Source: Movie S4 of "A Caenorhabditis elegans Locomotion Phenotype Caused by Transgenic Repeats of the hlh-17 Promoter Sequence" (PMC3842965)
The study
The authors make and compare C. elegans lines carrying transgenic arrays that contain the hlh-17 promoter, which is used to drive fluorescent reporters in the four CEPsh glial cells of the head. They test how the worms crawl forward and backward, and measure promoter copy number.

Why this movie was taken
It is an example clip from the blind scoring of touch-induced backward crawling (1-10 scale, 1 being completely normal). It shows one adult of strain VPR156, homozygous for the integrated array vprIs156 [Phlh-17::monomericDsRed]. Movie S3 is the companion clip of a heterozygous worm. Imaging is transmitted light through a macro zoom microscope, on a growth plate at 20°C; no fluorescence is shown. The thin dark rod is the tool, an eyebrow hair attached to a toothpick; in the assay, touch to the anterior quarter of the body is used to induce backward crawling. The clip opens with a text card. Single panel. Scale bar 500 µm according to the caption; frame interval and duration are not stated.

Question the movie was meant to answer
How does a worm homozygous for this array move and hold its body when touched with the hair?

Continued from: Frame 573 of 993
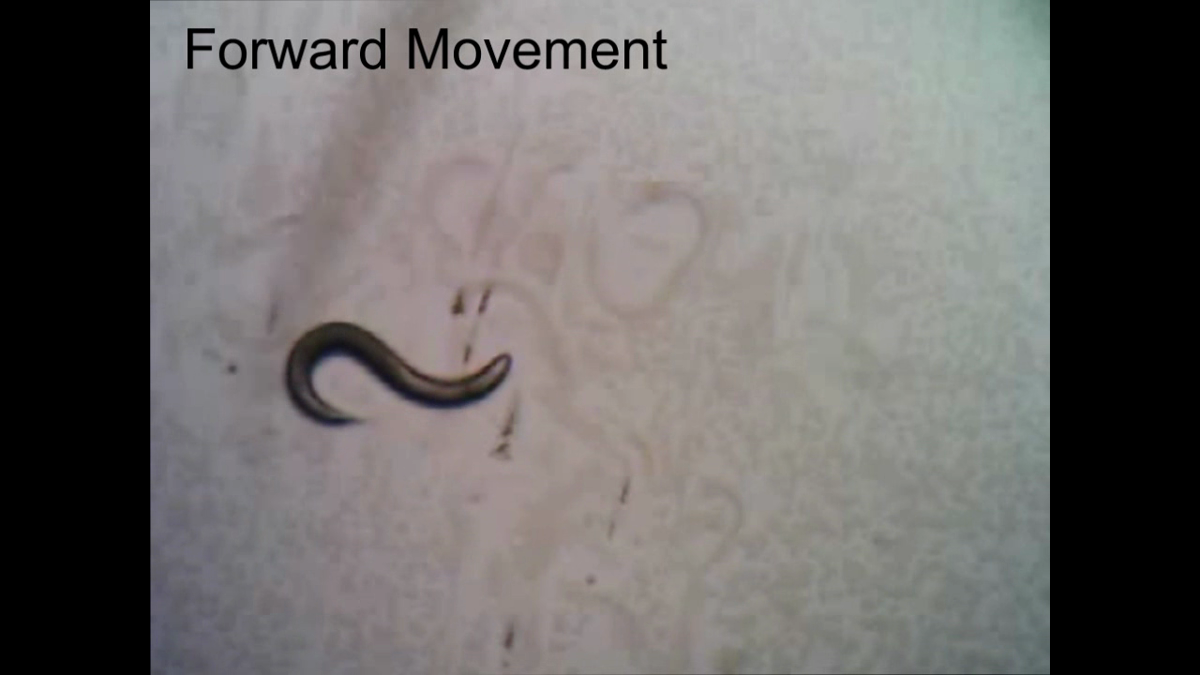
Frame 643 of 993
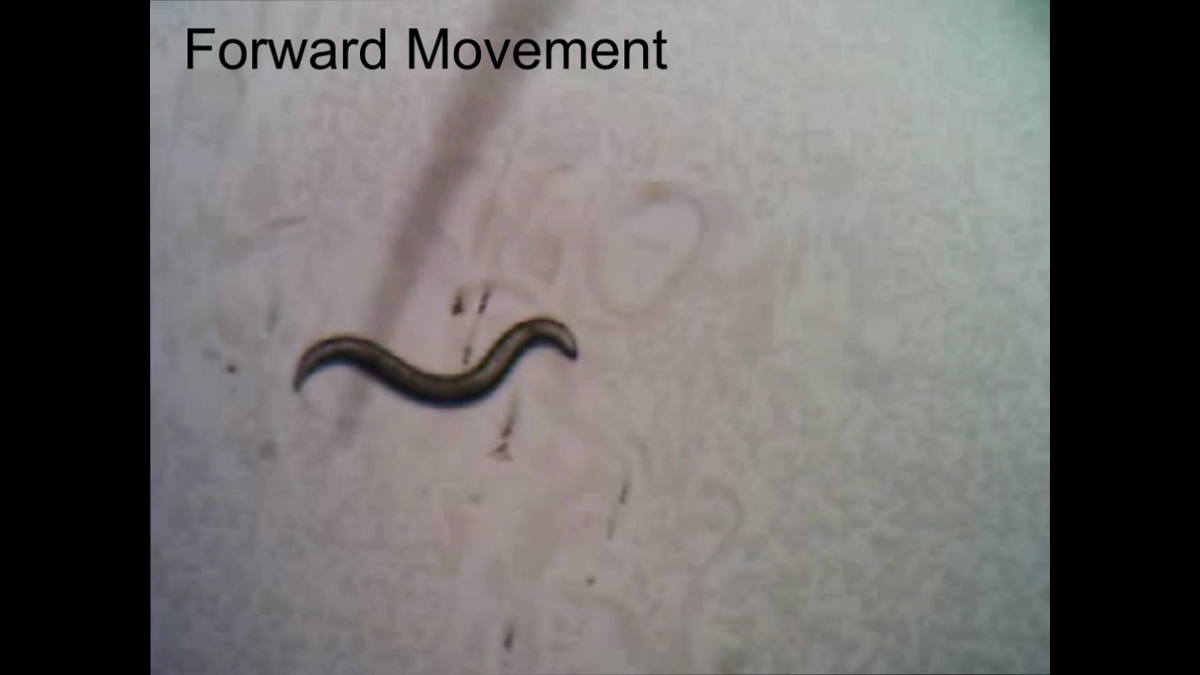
The worm crawls forward with a well-alternating wave, making the fault in its backing look more direction-specific. Its head bends one way, straightens, then turns to the opposite side, so head and neck muscle start a new bend. The midbody bend stays nearly fixed on the agar as about a quarter of a body length slides through it, so the wave runs tailward along the animal, as B-type motor neurons under AVB would drive it. The tail follows its own track and the loop unwinds into a shallow S, so the posterior muscle can relax and follow when the wave arrives from the head.

Most of this advance comes before the hair reaches the tail. At contact the tail slips back a few percent of body length, through pushing or a brief hesitation, then recovers as the hair lifts. PLM may have been activated, but this touch cannot have started the forward run, and no clear acceleration follows it here.

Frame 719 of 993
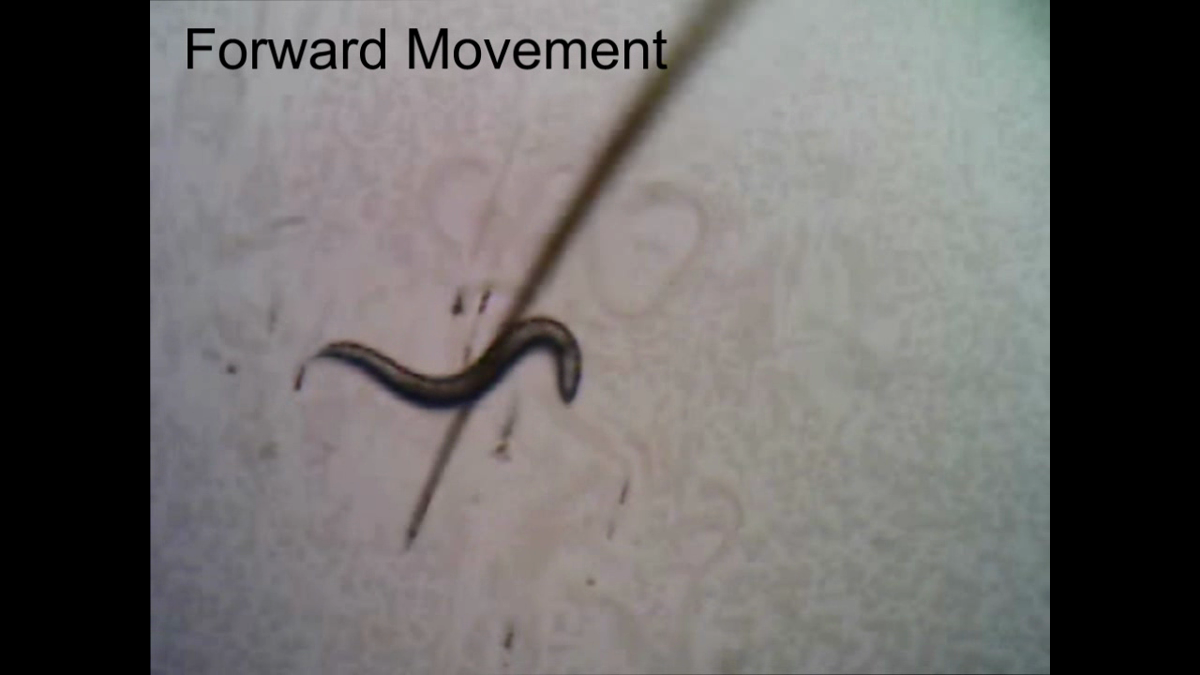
The worm keeps crawling forward, but it is losing speed despite touches that should favour forward movement. The head advances about a seventh of a body length, mostly early, and then barely moves. The body follows its own track, with the bend behind the head held on the agar, so the tailward wave continues under probable AVB and B-type motor neuron drive.

The hair crosses the tail and then the posterior body in sharp focus, where PLM could be activated, yet no burst of speed follows. PLM may be weakly stimulated, repeated touch may have habituated the response, or motor output may be limited. The hair now lies across midbody, near the boundary between the posterior and anterior touch fields. The head is slightly drawn back, by too little to call a reversal.

The neck bend has deepened into a hook without a clear opposite bend starting at the nose. Slow alternation may therefore affect forward crawling too, which weakens my suggestion that the fault is direction-specific.

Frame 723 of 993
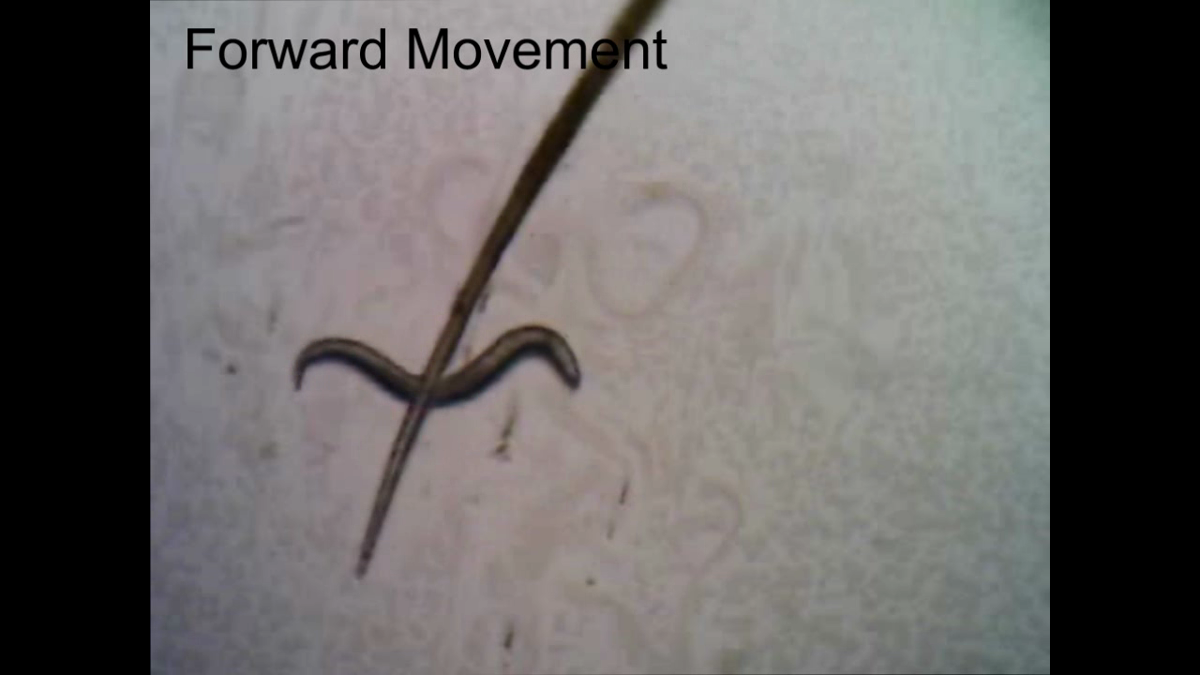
The worm abruptly shifts tailward, probably because the hair drags it, though touch may also have evoked a brief reversal. It is still at first. Within the next three frames, as the hair sweeps toward the tail and comes into sharp focus across midbody, the head is drawn back and the tail extends by roughly 5-10% of body length. The midbody bend keeps its place, so the body slides through it.

This is several times faster per frame than the earlier backing and matches the hair's direction, favouring a mechanical push. Contact here could also recruit ALM together with PLM, and in wild-type worms the anterior response tends to win when both are stimulated. A-type motor drive is therefore possible, but no new tail-to-head wave is clear.

The neck hook opens and shallows, so the muscle there is not locked short, and my suggestion that slow alternation also affects forward crawling has less support. Passive sliding could have opened the hook too.

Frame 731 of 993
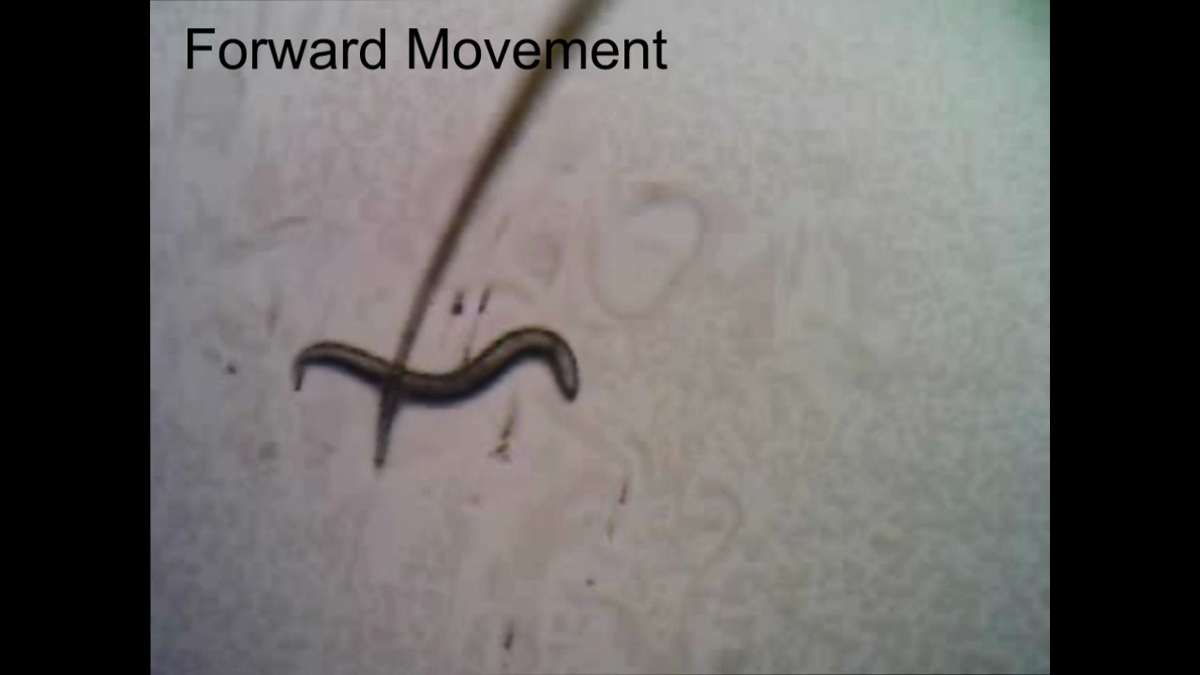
The worm does not continue backing once the hair begins to lift, which favours the mechanical-drag reading of the previous shift over a touch-evoked reversal. No tail-to-head wave follows, so there is no sign of sustained A-type motor drive. A very short reversal remains possible. The tail tip itself cannot be followed, because it lies over a dark mark on the agar.

Instead, the head extends by roughly 4% of body length and curls further toward the same side as before. The neck hook is therefore re-forming, probably as head and neck muscle on its inner side shortens again. This also suggests that its earlier opening was largely passive, so it was weak evidence for healthy alternation.

The midbody bend becomes shallower as the hair slides toward the tail, probably through release of pressure, muscle relaxation or both. With no clear shift of the tail, this is a local change of posture, perhaps the start of forward crawling. Touch in the PLM field brings no burst of speed here.

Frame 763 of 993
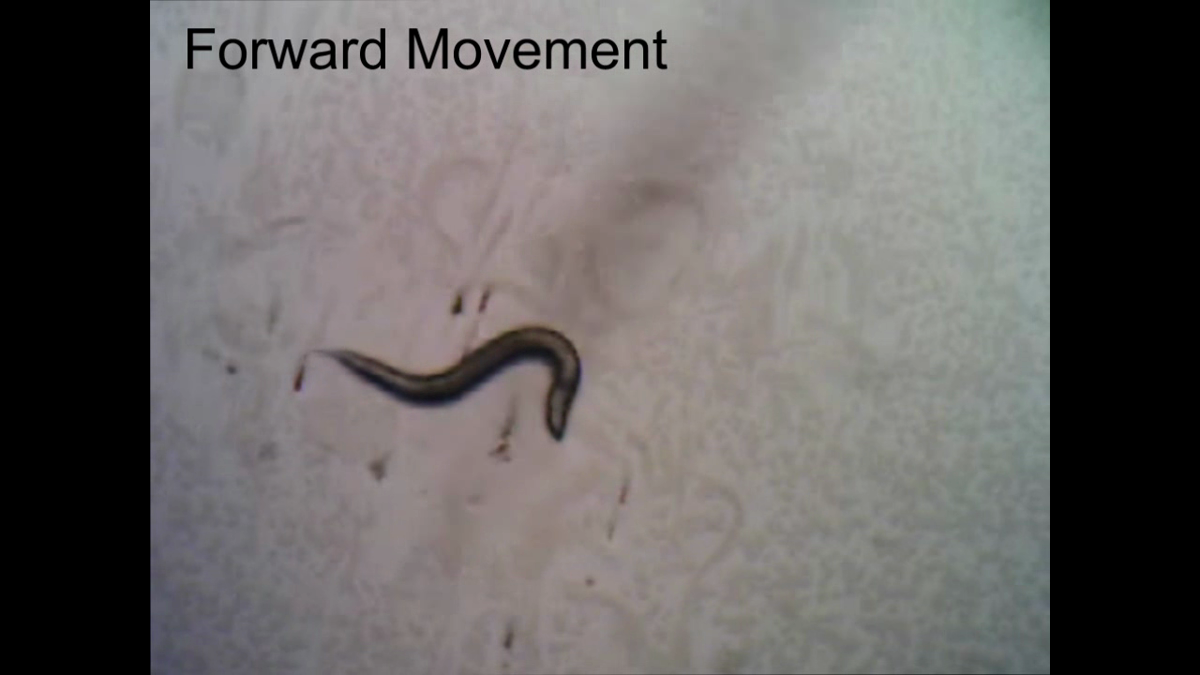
The worm resumes forward crawling as the hair leaves its posterior body. After a brief pause with the hair again in sharp focus, the head advances about a tenth of a body length, mainly as the hair lifts, then slows. The bends behind the head and at midbody stay nearly fixed on the agar while the tail is drawn along, so this is propulsion with a tailward wave, probably under AVB and B-type motor neuron drive. The timing fits PLM activation or simple release from pinning, but because the head was already edging forward, touch need not have started the run.

The neck bend deepens as more body enters it, while the head beyond it straightens, perhaps starting the opposite bend. That makes the hook more likely a slow phase of alternation than a lock. A blurred tool shadow now nears the anterior side, without visible contact.

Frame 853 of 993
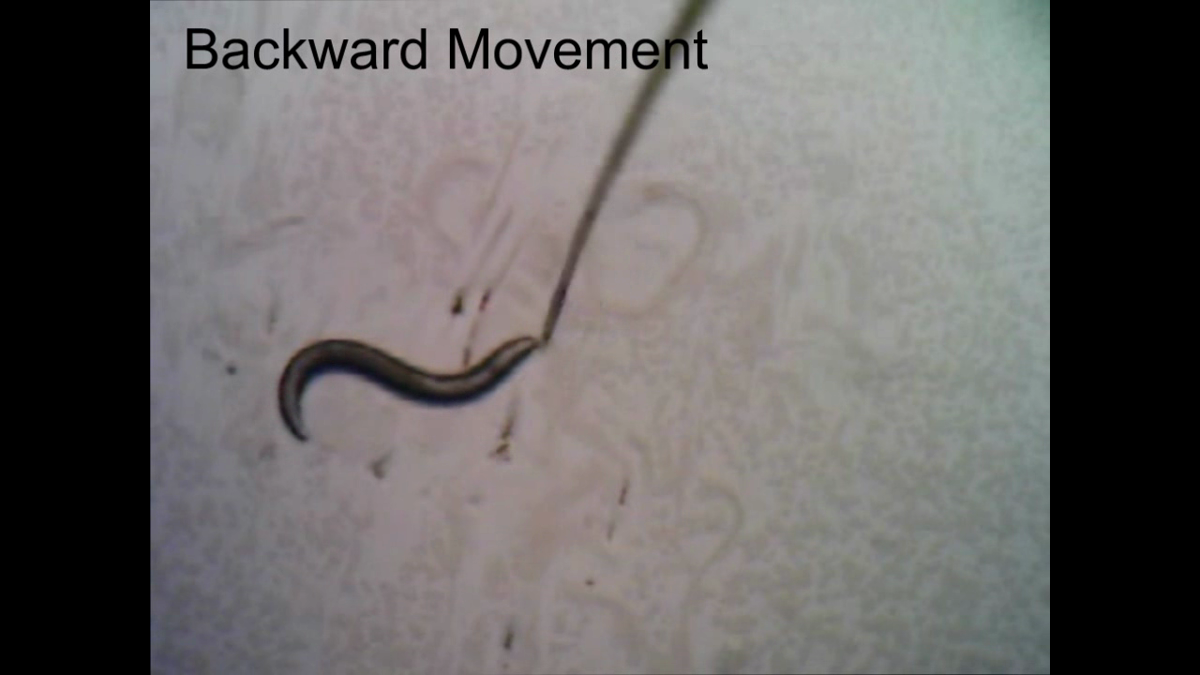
The worm switches from slow forward crawling into a sustained reversal, but the last clear touch before it was not on the anterior quarter. A touch across the posterior body is followed by only about 5% of a body length forward, then a stall while the blurred hair hovers over the neck. The hair then comes into sharp focus against the side just behind midbody, and within a few frames of its lifting the head draws back and the tail starts to lead. Contact there lies near the border of the touch fields, so ALM engaging AVD and AVA is possible but not shown, and a spontaneous reversal cannot be excluded. Only once the worm is already backing does the hair cross the neck sharply and then follow the nose, where ALM and AVM, and later ASH and FLP, could add drive.

The worm backs about 40% of its length. The midbody bend stays nearly fixed on the agar, the neck hook straightens as it runs off the head, and a new tail bend grows, so A-type motor neurons are probably sending waves headward. Initiation and traction therefore work here. The tail bend again deepens past a right angle with no opposite bend behind it yet, as before the earlier loop.

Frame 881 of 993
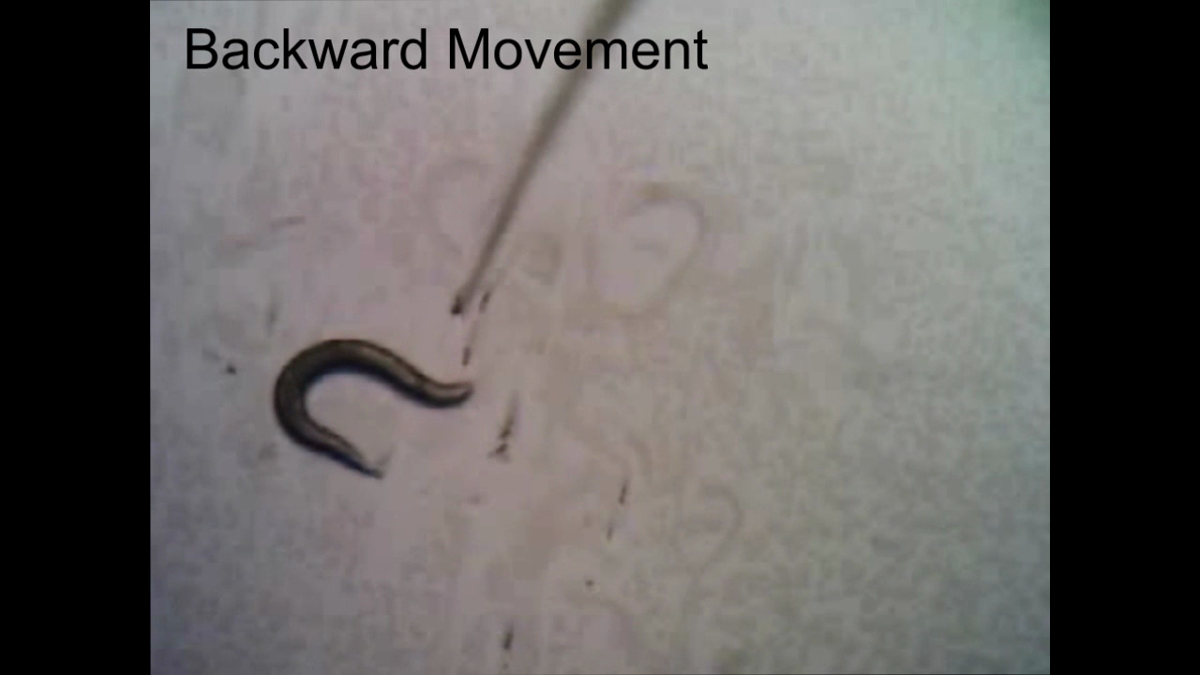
The worm keeps reversing, backing a little over a fifth of its length, and goes on after the hair lifts from its head. Backing is therefore self-sustained here, probably by continued AVA and A-type motor neuron drive. The hair comes into sharp focus across the nose midway, where ASH, FLP and other head mechanosensory neurons could respond, but backing is not clearly faster afterward and eases slightly by the end.

The tail bend opens into a broad U while its outer edge stays nearly fixed on the agar, and the bend behind the head is running off the front. The wave is thus still travelling headward with traction. Unlike before the earlier loop, the tail straightens as it leaves the U instead of winding inward, so muscle on the inner side is probably relaxing. That weakens my comparison with that loop. Still, no clear opposite bend has formed and one same-sided curve occupies about half the body, so late or weak alternation remains plausible. An agar mark partly obscures the tail tip.

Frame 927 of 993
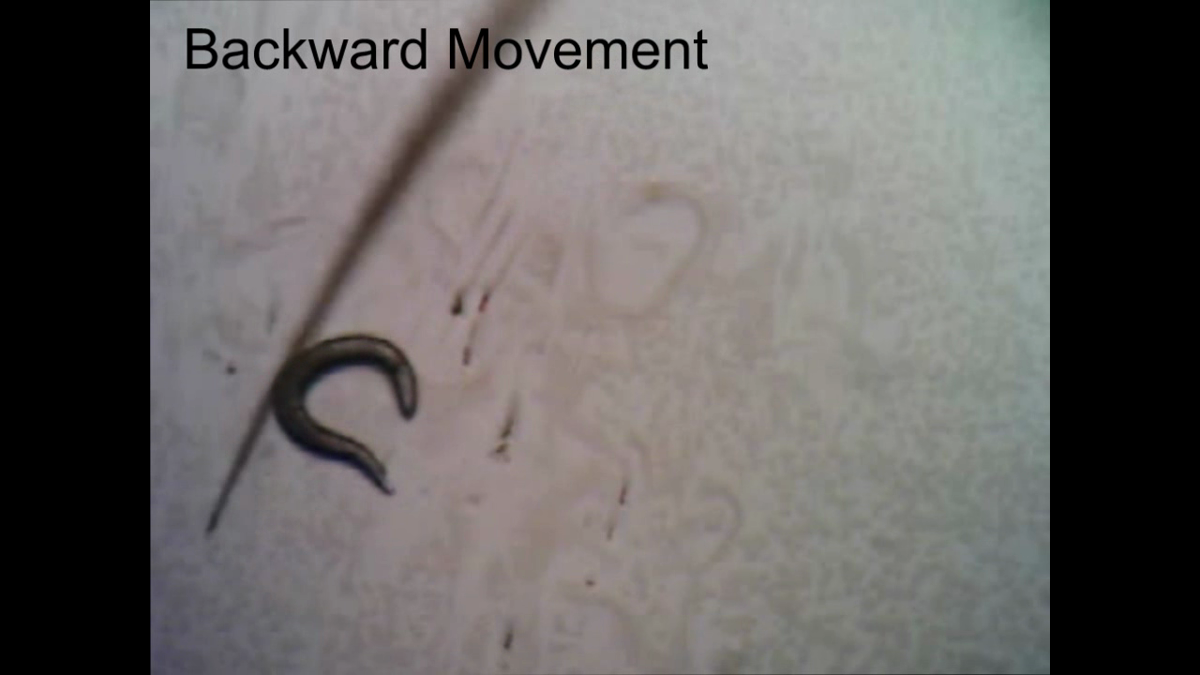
The worm's reversal slows almost to a halt as its body closes into a C. With no hair on it, the tail advances only about 6% of body length. Over the same period, the bend behind the head runs off the front and the large U-shaped bend spreads into the neck, so the head swings inward. That is what a headward wave, probably driven by A-type motor neurons, would do, though active neck muscle shortening probably adds to it. In wild-type worms, long reversals often end in a deep head turn, so the curl alone is not abnormal.

The tail now turns outward, starting the opposite bend I found missing. Posterior alternation is therefore present, but late and shallow, while most of the body still curves to one side. This favours weak or slow alternation over its absence.

The hair reaches the outer midbody only after the head has curled and backing has nearly stopped, so it caused neither. No response to it is visible yet.

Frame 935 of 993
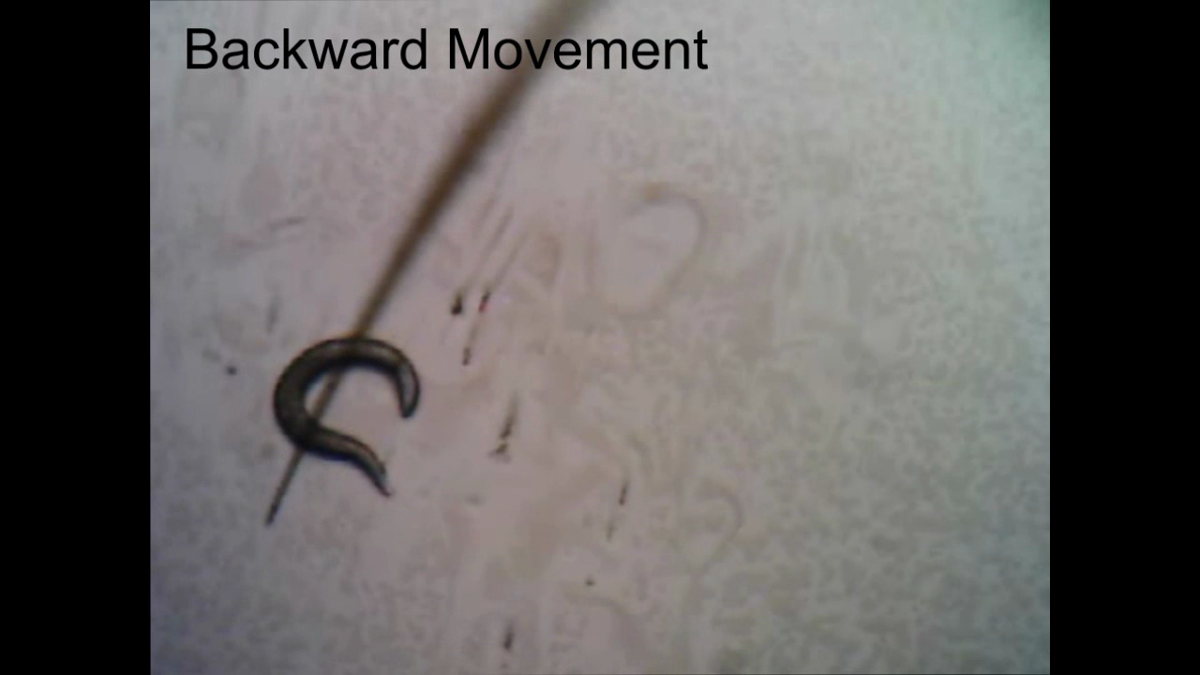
The worm's reversal has essentially stopped, and it holds its C through another approach of the hair. The head, outer curve and tail tip stay within about 1% of body length of their places on the agar. The slight outward tail bend persists without visibly travelling headward, so A-type motor neurons are not producing readable propulsion. Held muscle tone, or simply the grip of the surface film on the body, could keep the curve in place.

The hair first lifts and blurs, then returns to sharper focus across the C, crossing roughly the anterior third and again the posterior body. If it is pressing, it could stimulate the ALM/AVM and PLM fields together, giving the worm conflicting commands to back up and to advance. Yet the cuticle is not clearly dented, and only a few frames have passed. The lack of renewed movement therefore does not show touch insensitivity; a pause between commands is equally possible.

